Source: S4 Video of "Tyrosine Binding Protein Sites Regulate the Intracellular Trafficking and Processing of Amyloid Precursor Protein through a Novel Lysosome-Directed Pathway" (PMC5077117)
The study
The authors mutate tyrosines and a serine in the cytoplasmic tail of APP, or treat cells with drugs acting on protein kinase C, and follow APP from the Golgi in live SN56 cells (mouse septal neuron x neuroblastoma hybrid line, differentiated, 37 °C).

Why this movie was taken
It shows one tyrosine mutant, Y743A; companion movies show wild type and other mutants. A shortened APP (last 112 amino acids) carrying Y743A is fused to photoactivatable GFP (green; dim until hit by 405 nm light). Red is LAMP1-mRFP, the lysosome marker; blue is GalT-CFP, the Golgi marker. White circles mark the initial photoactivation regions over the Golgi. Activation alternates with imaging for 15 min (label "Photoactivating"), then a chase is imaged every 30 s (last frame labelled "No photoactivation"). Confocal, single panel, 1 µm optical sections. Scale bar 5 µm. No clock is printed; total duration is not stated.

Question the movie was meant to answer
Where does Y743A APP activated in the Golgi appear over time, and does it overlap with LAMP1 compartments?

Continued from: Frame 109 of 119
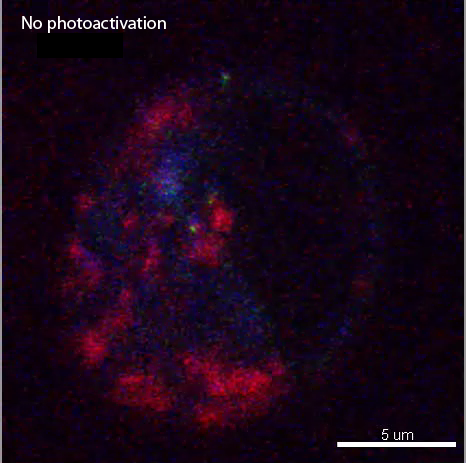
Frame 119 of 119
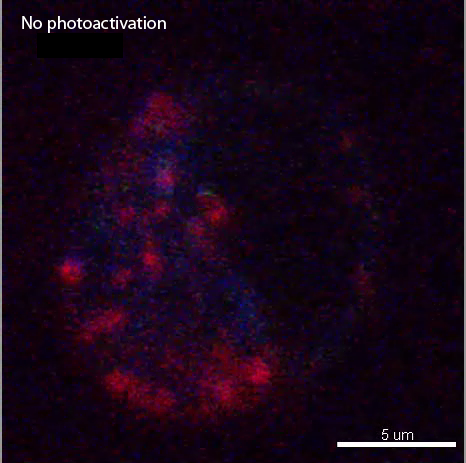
The cell ends with its Golgi almost cleared of visible Y743A APP, and the last bodies around it fade over about 5 min. The punctum beyond the upper lysosomes and the bright speck beside mid-stalk are lost in the first step. Only a weak APP arc persists at the edge of the mid-stalk LAMP1 organelle, brightening and fading without filling it, which suggests apposition more than clear delivery.

LAMP1 organelles remain visible and mobile: along the cell's side a bright clump elongates and dims, another compacts into a round body at the edge, and the lower belt breaks into clumps. LAMP1 signal also appears over the remaining GalT patch, probably an organelle passing over it.

Over roughly 40 min of chase, APP left or lost its signal without visibly accumulating in most LAMP1 compartments. Surface export, degradation and bleaching remain possible, and so does γ-secretase cleavage, which would release the tagged tail and let its signal disperse soon after arrival. Any effect of Y743A therefore needs comparison with wild type.

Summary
The Golgi sorts membrane proteins such as APP at its trans face toward the surface, endosomes or lysosomes. During about 15 min of activation (frames 1 to about 33), Y743A APP lit up along the GalT-positive ribbon, spreading beyond the activation circles, probably through connected cisternae. Small APP puncta appeared around it, but none could be tracked from budding to a destination. A fine APP haze also spread through the cytoplasm and around the nucleus, so that the bright Golgi area held about three quarters of the visible signal early and about half by the end of activation. The ribbon changed from a compact hook into granular patches.

During the chase, diffuse Golgi APP faded while the remainder gathered into a few dense bodies. One appeared over a LAMP1 compartment at about 9 to 10 min (frame 52), and another at the hook's outer bend had compacted by about 18 min (frame 70). These split and dispersed between about 20 and 30 min. By about 42 min (frame 119), almost no APP remained visible. LAMP1 organelles moved and regrouped throughout, mostly without clear APP. GalT and LAMP1 signals also dimmed, so the APP loss combines trafficking or turnover with probable bleaching and focus drift.

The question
The movie answers it partly. Golgi-activated Y743A APP appears first in the ribbon (frames 3 to 12), then in small peripheral puncta, a cytoplasmic haze and a rim around the nucleus (frames 20 to 31), and later in dense bodies beside the Golgi (frames 44 to 79). Overlap with LAMP1 is confined to a few sites beside the Golgi. Mid-stalk shows it during activation (frames 23 to 29), and again in most frames from 47 to 72, about 12 min, before the APP and LAMP1 signals separate. A body outside the hook carries LAMP1 around frames 24 to 32 but later joins the Golgi rim, and a weaker case appears near frame 94. Delivery to a late endosome or lysosome is therefore plausible there, though apposition within a 1 µm section is not excluded. Most scattered LAMP1 compartments never show clear APP. In the wild-type companion movie too, the clear overlap is with LAMP1 structures inside the Golgi ring while most scattered ones lack APP, so their emptiness here is not evidence of a Y743A defect. The paGFP tag faces the cytosol, so arrival would not be hidden by simple acid quenching; γ-cleavage freeing the tag [PMC4237969], or uptake into internal vesicles and degradation, could hide it. Quantification across cells is needed.

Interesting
First, APP concentrates into dense bodies after activation stops (frames 44 to 70). They could be trans-Golgi sorting domains or endosomes that hold cargo before fission. Confidence is moderate, since material may enter the section. Fast volumetric imaging with TGN46, Rab5 and AP-3 markers would test this.

Second, an APP rim borders the dark nucleus from about frame 20 and persists, fading, to about frame 100, with cytoplasmic haze and occasional LAMP1 organelles outside it. It is probably nuclear envelope/ER, supplied by retrograde transport or by activation above and below the Golgi. The nucleus stays dark, which argues that the haze is membrane-bound APP rather than freed tag. Confidence is moderate. ER and membrane markers, plus activation away from the Golgi, would test it.

Third, the ribbon loosens while the LAMP1 file in the probable neurite fades and is gone by about frame 20. This could mean Golgi remodelling and neurite retraction, perhaps light stress, or simply cell tilt. Confidence is low. Unactivated and 405 nm-only controls, imaged in three dimensions with a membrane dye, would test it.

